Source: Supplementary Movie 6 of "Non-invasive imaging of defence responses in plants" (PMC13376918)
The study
The authors build plants that make their own light through the fungal bioluminescence pathway, which converts the plant's caffeic acid into luciferin. In reporter lines the luciferase gene (nnLuz) is driven by a jasmonate- or salicylate-responsive promoter and the other pathway genes are always on. Plants are filmed during normal development, wounding, and pathogen or pest attack.

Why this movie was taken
It is the constitutive-expression control for the whitefly experiment. Luciferase is driven by the 35S promoter, not a hormone-responsive one, in a 4-week-old Nicotiana benthamiana plant. Greenhouse whiteflies (Trialeurodes vaporariorum, about 100 per plant) were released onto plants under a glass tank. Single panel centred on one leaf; no added substrate. Colour shows luminescence intensity: black/blue low, through purple and orange, to white high (bar 0 to 16380, units not given). Consumer camera, 30 s exposures every 30 min for about 7 days; printed clock 0 to 165 hours. No scale bar.

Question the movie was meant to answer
Does light emission from a constitutively luminescent leaf change during whitefly infestation, and if so where and when?

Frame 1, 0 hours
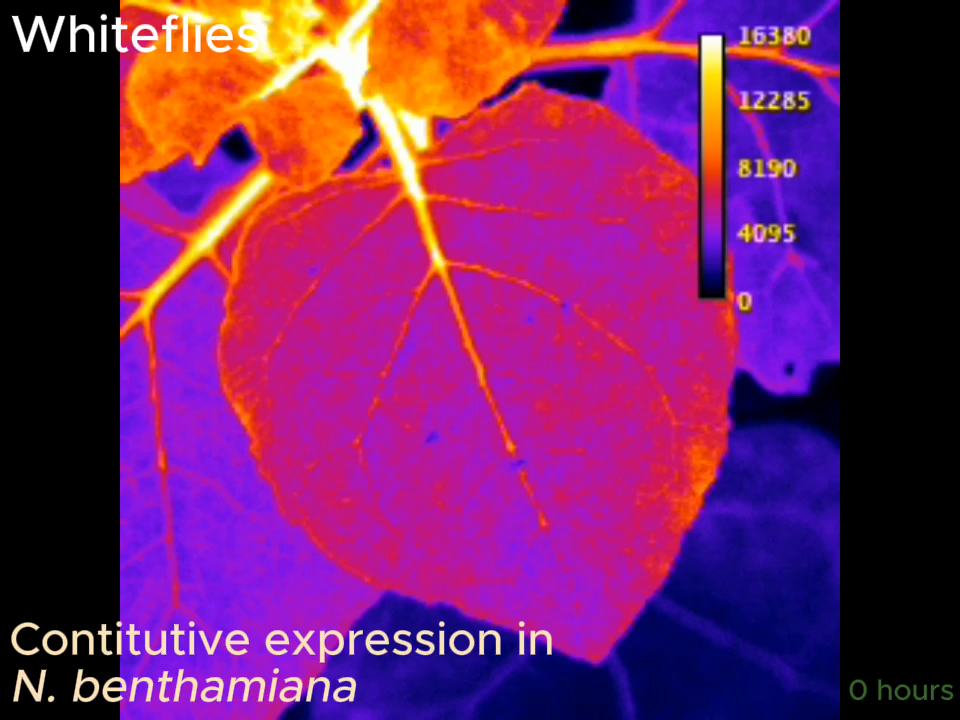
Every living cell of this *N. benthamiana* plant can make its own light: the fungal pathway turns caffeic acid, a phenylpropanoid intermediate, into luciferin, which nnLuz oxidises with oxygen. Because 35S drives nnLuz here, light should not report jasmonate or salicylate signalling directly. It reflects luciferase level, caffeic acid supply, cofactors and oxygen, so a change during attack would point to altered metabolism, cell state or general expression. Whiteflies are known to thread their stylets between cells to feed on phloem, usually from the leaf underside, causing little crushing. The film asks whether that feeding alters this baseline.

At 0 hours the plant already has a developmental pattern. The shoot apex and youngest leaves emit most, the focal blade is intermediate, and the leaves beneath it are dimmer, partly perhaps through shading and focus. Petiole and midrib outshine the blade, with light falling toward the tip; strong 35S activity in vascular tissue, phenylpropanoid flux for lignin and sheer tissue thickness probably all contribute. One stretch of the focal leaf's margin is brighter than the neighbouring blade. Since it is present at the start, it cannot be read as a response developing during filming; earlier damage or local physiology is possible. A few small dark spots, including one across the midrib, could be insects blocking light, but they cannot be identified here.

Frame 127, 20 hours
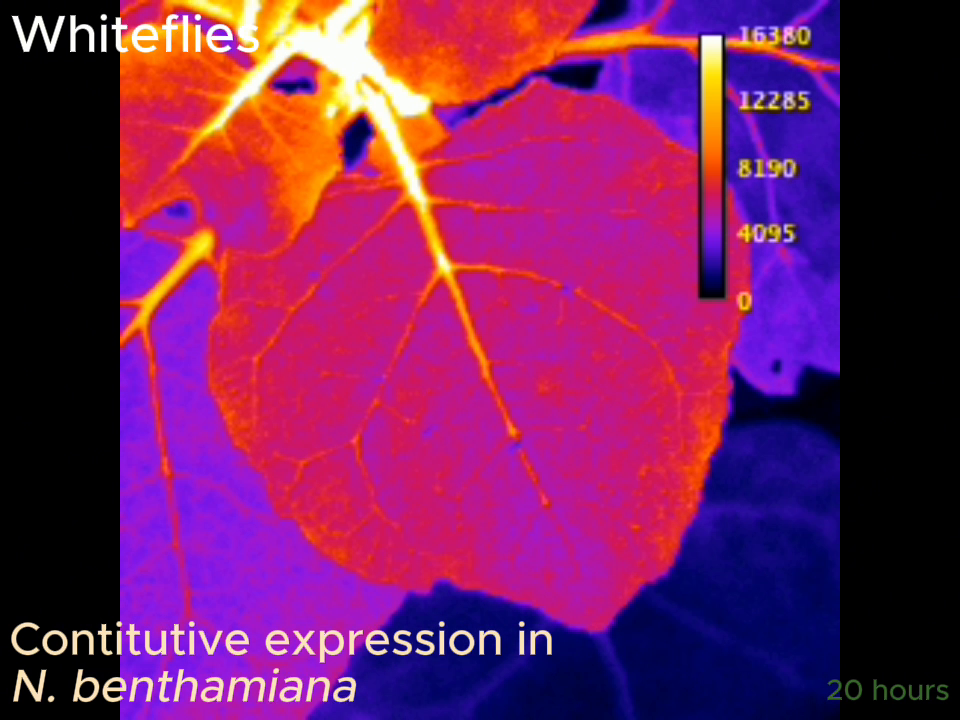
The focal leaf's light rises and then falls, a tissue-wide swing more like a daily rhythm in metabolism than a reaction to feeding sites. The blade brightens by about a fifth, peaking near 15 hours, most along the sides and fine veins and least near the tip, then by 20 hours has lost more than half of that gain. The young apical leaves also fade late on. The older leaf beside the blade swings the same way by less than 10 percent, while the deepest leaf only dims slightly. A shared swing favours a plant-wide cause. Luciferase under a constitutive promoter is also known to oscillate daily in duckweed (PMC12235419); here caffeic acid supply or expression may vary similarly, but one swing cannot establish a rhythm.

The blade also lifts, looking shortest between 5 and 10 hours, then partly settles, as leaves commonly do daily. Posture alone explains the light poorly, since brightness peaks many hours later. A young leaf spreads over the blade's base, showing continued growth.

The bright margin rises and falls with the blade. The dark midrib spot stays fixed to the tissue, making a wandering insect unlikely; a blemish or settled insect remains possible.

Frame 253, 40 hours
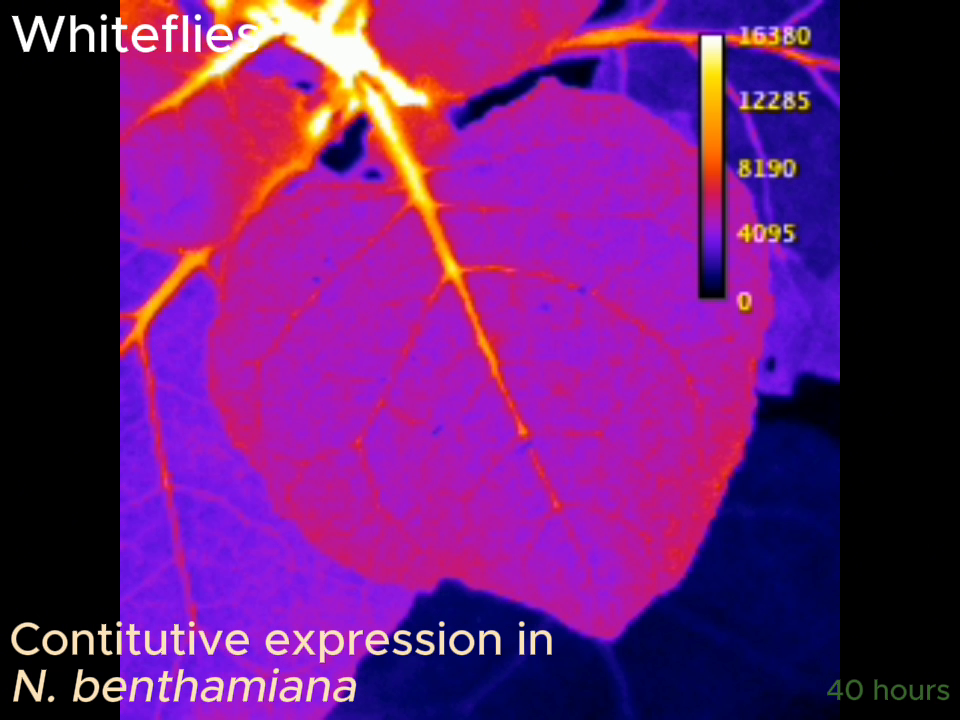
The focal leaf stops losing light for about ten hours and then dims again, so a daily rhythm seems to run on a falling baseline. The blade dims until about 26 hours, holds and regains a few percent between 27 and 36, then declines from about 37, ending nearly a fifth below its 20-hour level. The pause falls roughly a day after the first peak, which supports the rhythm, but the gain is far smaller, so something also lowers the baseline. Leaf movement recurs too: the blade looks shortest near 32 hours, roughly a day after its first lift, then lowers while the light falls.

The loss differs between organs. A young leaf near the apex and the deepest old leaf each lose about a quarter, the older leaf beside the blade only about a tenth, so a uniform camera drift is unlikely. Maturing tissue probably sends less carbon into caffeic acid or makes less luciferase, while deep shading may starve the oldest leaf; sugar loss to whiteflies could contribute, but no uninfested plant shares the view. The petiole and midrib stay brightest.

Feeding sites are not evident. The bright margin dims with the blade, and several dark spots, including the midrib one, stay fixed to the tissue without bright halos.

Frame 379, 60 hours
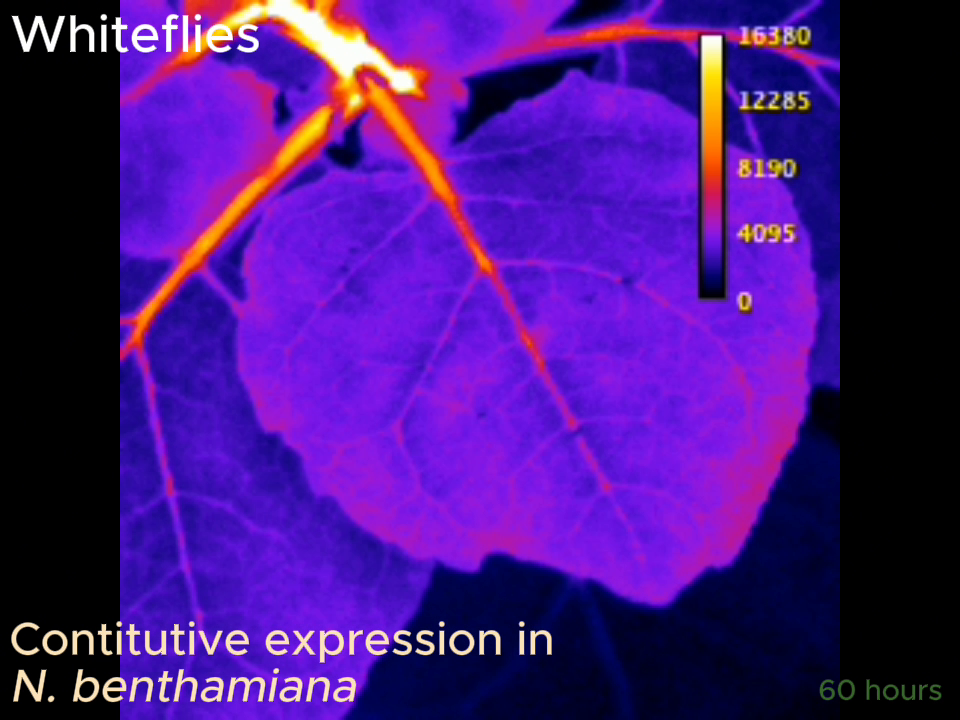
The plant continues to lose light in another daily step, with the older leaves now losing at least as much as the focal blade. The blade dims fastest around 43–46 hours, about a day after the fall that followed the first peak, then nearly levels off from about 50 to 63 hours, having lost close to 30 percent. The older neighbour loses about a third and the deepest leaf nearly half. Maturation of the focal leaf alone therefore cannot explain the fall; a plant-wide drop in caffeic acid supply, luciferase or general metabolism is more likely, and unequal losses argue against simple camera drift.

Within the focal blade the basal part, toward the petiole, loses most, while the distal blade fades least, so the early advantage of the base is turning into a deficit. The midrib and petiole fade too, but veins stay above the blade. The apex remains brightest.

Leaf movement continues daily: the blade looks shortest between 55 and 60 hours, then lowers. The young leaf has moved off its base, exposing the neighbouring petiole. The bright margin fades with the blade and persists, and the fixed dark spots gain no halos, so feeding has no visible local signature.

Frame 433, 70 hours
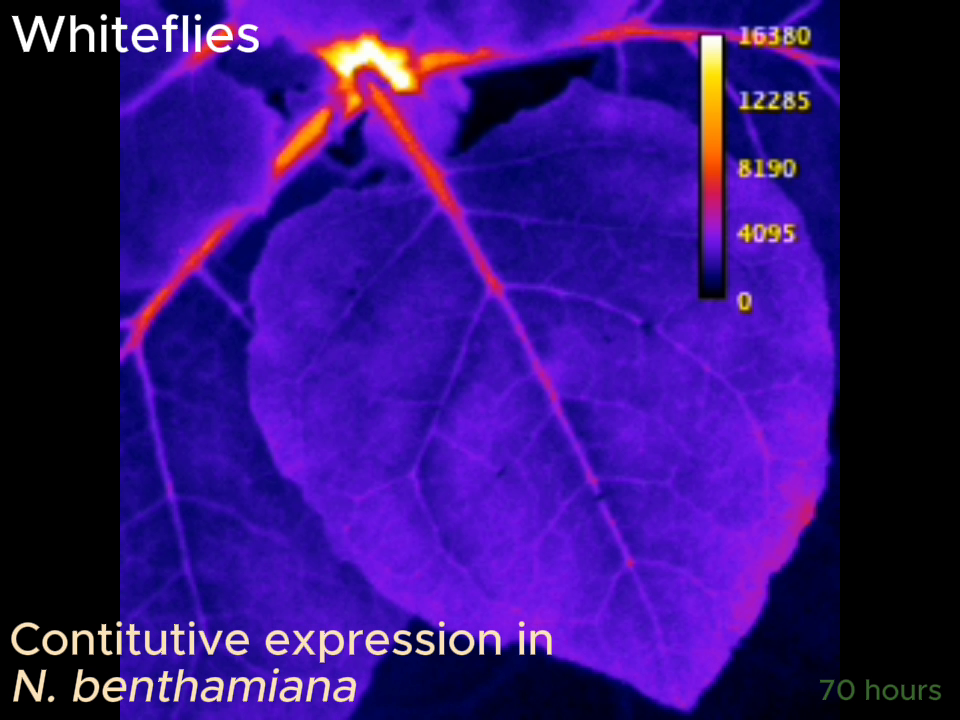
The plant loses light in its steepest daily step so far: after a small, quick rise at about 64 hours, the focal blade dims continuously, at roughly 5 percent per hour, losing nearly 30 percent by the end of the interval. Earlier fast falls came just after 20 hours and between 40 and 50 hours, so clock- or light-timed metabolism probably acts on a declining baseline. Caffeic acid supply is a plausible target, but luciferase level or cofactors fit too.

The blade lowers and flattens mainly before 66 hours, so posture may help the brief rise but cannot explain most of the later dimming. The basal blade and the mesophyll beside the larger veins darken most strongly, by up to about 40 percent against a quarter distally, leaving secondary veins distinct. The midrib and petiole themselves lose about a third along their length. The older neighbour and young leaves dim too, favouring a plant-wide change. A young leaf again covers part of the neighbouring petiole.

The bright margin narrows but fades less than the blade beside it, so its contrast grows. Dark spots stay fixed without halos, so whitefly feeding still has no recognisable local signature.

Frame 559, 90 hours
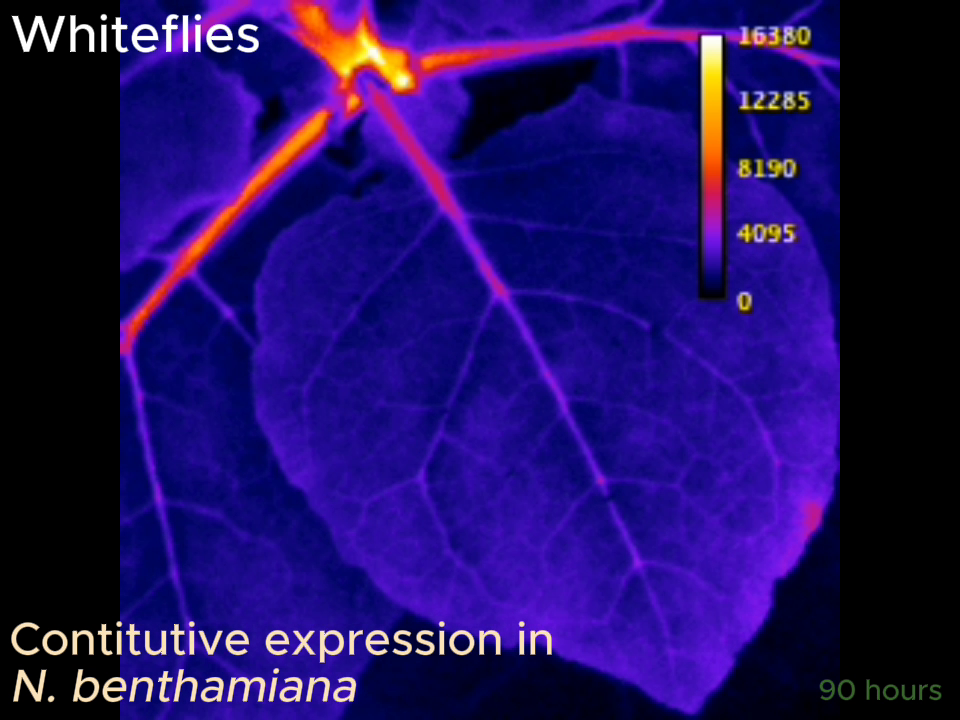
The leaf is repeating a daily cycle on a falling baseline. The blade dims quickly until about 80 hours, stays low until 87, brightens by close to 10 percent between 87 and 90, then drops again just after 90. The midrib gains about twice as much in proportion as the blade, so the recovery is led by vascular tissue. Fast falls beginning near 17, 38, 65 and now 91 hours make clock- or light-timed supply of caffeic acid, or of luciferase and cofactors, more convincing, though each recovery is smaller than the loss. The blade is shortest near 84 hours and lowers before 90, but this movement is now slight, so posture may aid the brief gain and explains the final drop poorly.

The apex and focal petiole fade, yet the older neighbour's petiole ends as bright or brighter, even along stretches already exposed at 70 hours. That argues against simple camera drift and suggests organs differ in their loss, although petiole angle may contribute.

The bright margin contracts to a compact spot that loses almost no light while the blade around it fades, possibly old damage keeping phenylpropanoid flux high. Fixed dark spots still lack halos, so no local feeding response is recognisable.

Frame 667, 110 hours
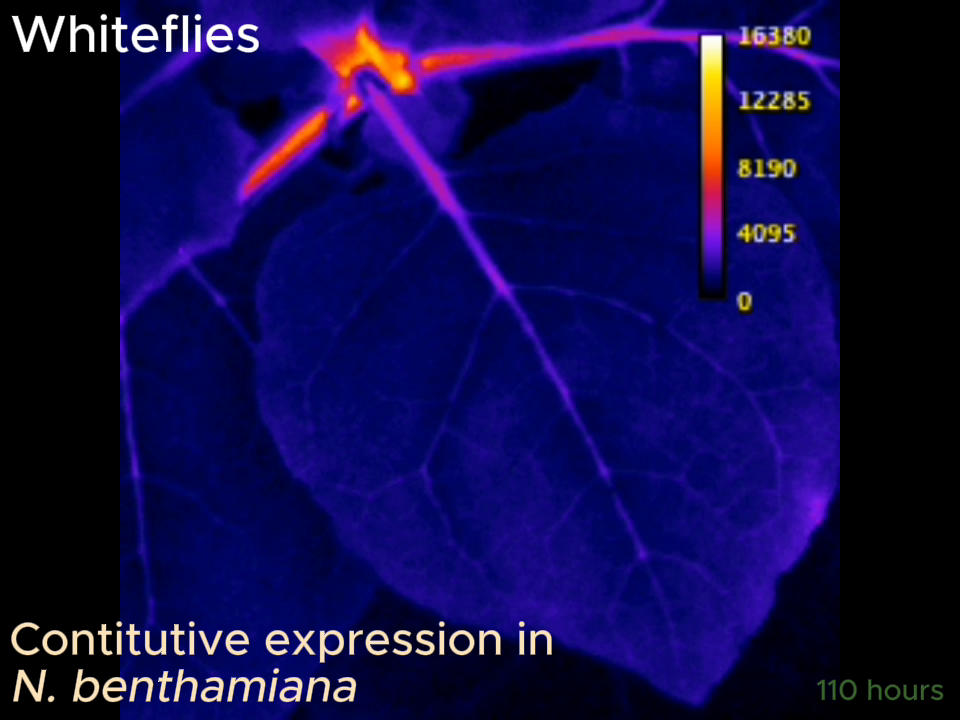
The focal leaf loses light until about 105 hours and then begins to recover, so the next daily cycle runs at a still lower output. The blade dims steadily from 90 to about 100 hours and pauses, then drops by about a tenth within an hour near 104. The older neighbour's blade drops in step, so an outside switch, such as lamps or temperature, probably acts on the whole plant. By 110 the blade has regained somewhat less than a tenth and the midrib about a fifth. That gain comes about a day after the previous one and supports the rhythm. Veins may recover more because their phenylpropanoid supply is probably larger, leaving mesophyll limited by caffeic acid or luciferase. The basal blade is now darkest, while the distal blade and margins retain more light.

Leaf movement has become weak: the blade is only slightly shorter at 104–108 hours, so posture hardly affects the light. A shifting leaf twice covers the older neighbour's petiole, explaining much of its apparent loss, though the exposed part and apex also fade.

The bright margin spot dims with the blade but keeps more than twice its neighbours' light, so the idea of locally high flux still stands. No local feeding response is recognisable.

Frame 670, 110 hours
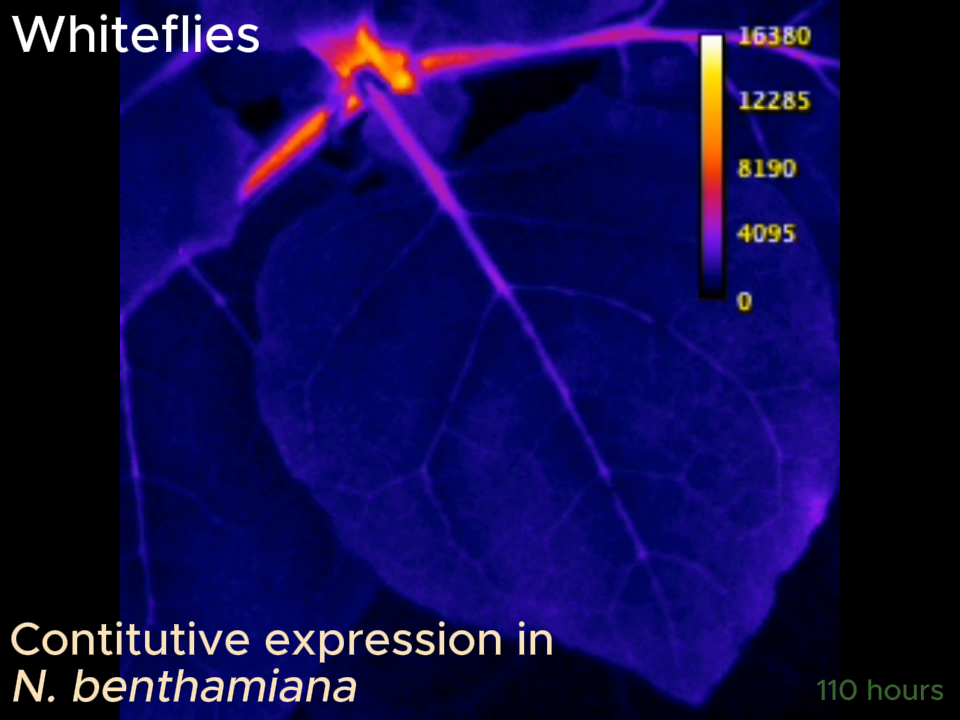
The plant has not visibly changed: the clock still reads 110 hours, and the leaf, veins, petioles and apex match the previous frame. This is effectively the same moment, so it cannot show whether the leaf has reached a lasting plateau or is only pausing between daily losses, and the slight vein recovery gains no further support.

The still view does show how unevenly the leaf's remaining light is spread. The apex and the older neighbour's petiole stay far brighter than the focal blade, so those organs probably keep more caffeic acid or luciferase, helped by their thickness. One secondary vein loses its light over a short gap before continuing toward the margin. A blemish, a fold or a settled insect could block or interrupt it, but with no bright rim it is not evidence of a feeding response.

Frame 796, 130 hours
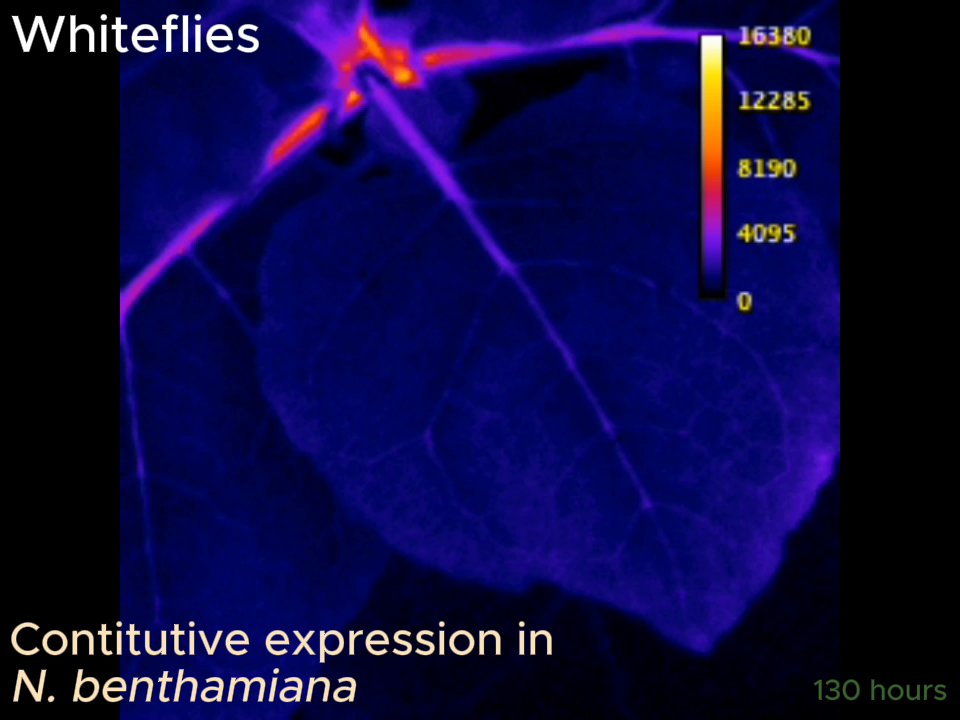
The focal leaf completes another small daily cycle on its falling baseline, so the state at 110 hours was a pause, not a lasting plateau. Midrib, secondary veins, mesophyll and margin brighten together near 112 hours, mostly within one half-hour between exposures and about a day after the quick rise near 88. The midrib gains about a quarter, the blade about half as much in proportion. So abrupt a rise over the whole leaf suggests an outside switch, probably lamps or temperature, acting on the enzymes or adding brief afterglow from illuminated chlorophyll, on top of slower metabolic change. The gain is lost mainly between 115 and 120 hours; light then holds until another quick drop, about a tenth, near 128. By 130 only faint vein branches remain.

The blade lengthens only slightly during the gain, so posture explains little of it, and remains extended through the 115–120 hour fall. It lifts again between about 124 and 132 hours, which may add to the late dimming.

The bright margin spot rises and falls with the blade, staying more than twice as bright as the tissue beside it. The gaps in the midrib and secondary vein stay fixed without bright rims, leaving no recognisable feeding response.

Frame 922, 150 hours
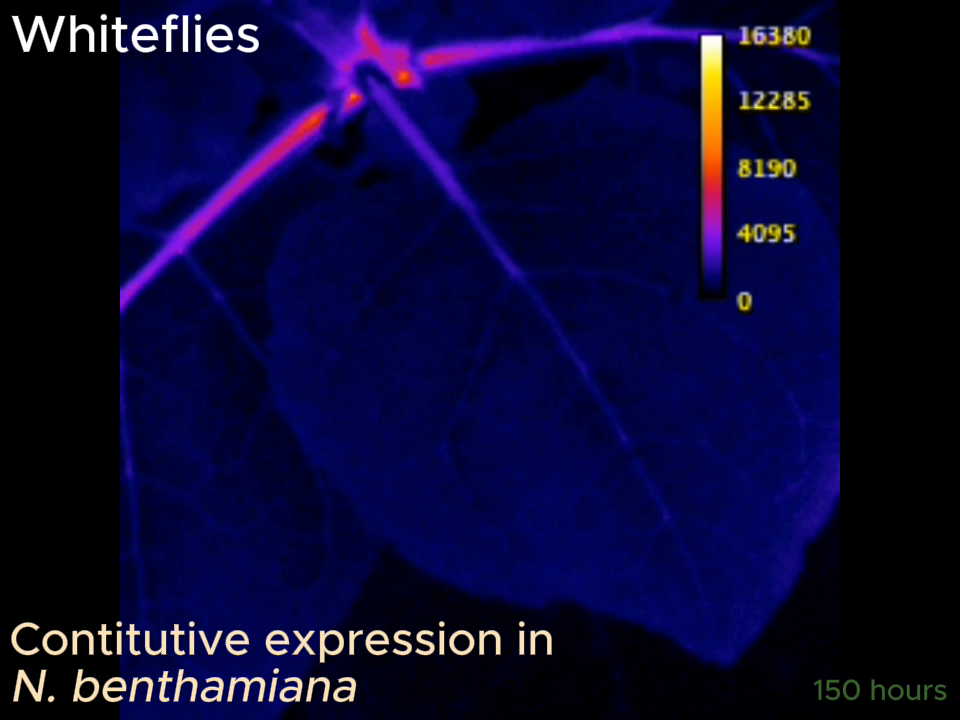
The focal leaf goes through another small daily cycle, ending at its lowest output so far. Mesophyll, veins and margin brighten quickly near 136 hours, 24 hours after the previous rise. The blade gains about a tenth and the midrib about a fifth, so recovery is again strongest along the vasculature. From about 138 hours the blade dims at 4–5 percent per hour, pauses between 147 and 151, then drops by a further tenth near 152, losing its patchy mesophyll glow and leaving a thin midrib and faint branches. The quick rises and drops repeat at fixed daily times, about 16 hours apart within a day, which fits a lamp or temperature schedule. The slower falls between them fit timed caffeic acid supply, luciferase or cofactors.

The blade is shortest near 135 hours, during the gain, then lowers slightly through the fall and stays lowered, so lifting cannot explain the loss. The apex also fades, while the older neighbour's petiole stays bright and is newly uncovered by a moving leaf.

The bright margin spot peaks with the blade, then fades as it nears the edge of view. No new focal response marks feeding; gradual stress from whiteflies remains possible but inseparable from ageing.

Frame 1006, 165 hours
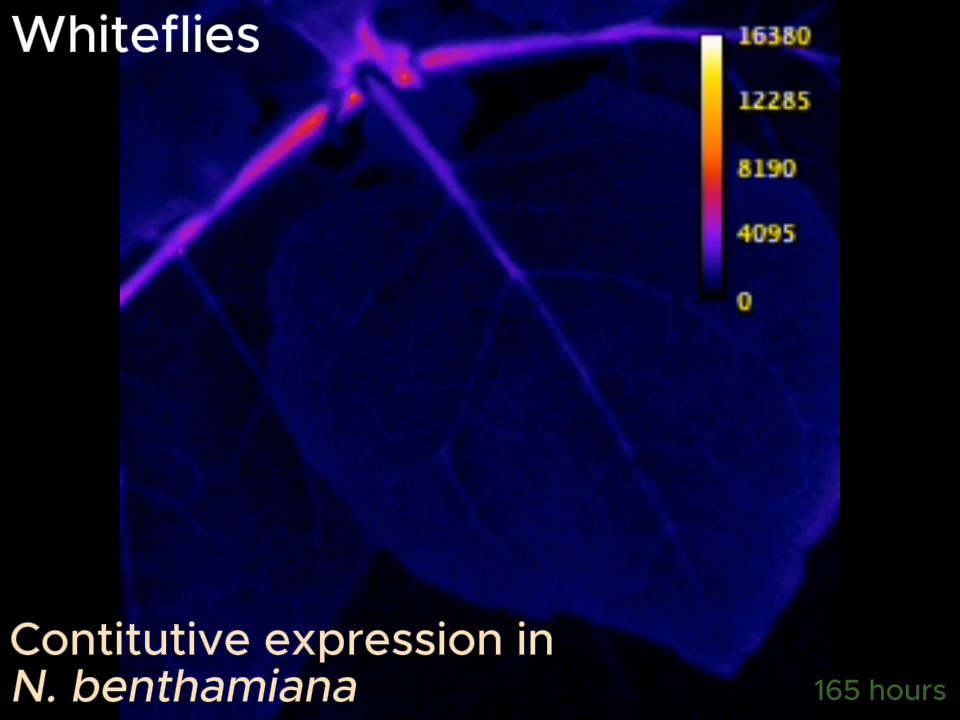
The focal leaf runs another weak daily cycle, with the veins again gaining more than the mesophyll. The blade brightens by about a tenth and the midrib by about a quarter between 158 and 162 hours, mostly in a quick rise near 160, 24 hours after the previous one. By the last exposures the mesophyll has dimmed below its earlier minimum while the midrib and fine branches remain distinct. Timed supply of caffeic acid, luciferase or cofactors still fits, with vascular tissue probably better supplied and an outside lamp or temperature switch probably triggering the rise. The blade hardly changes length, so posture contributes little.

The older neighbour's petiole loses light along a stretch where a shifting leaf appears to overlap it; shading is likelier than a local metabolic change.

Over the week, constitutive light is therefore not constant: the focal blade falls nearly ninefold with small daily ripples, but no new foci or spreading front marks whitefly feeding. Ageing, growth conditions and gradual feeding stress remain inseparable without an uninfested plant in view.

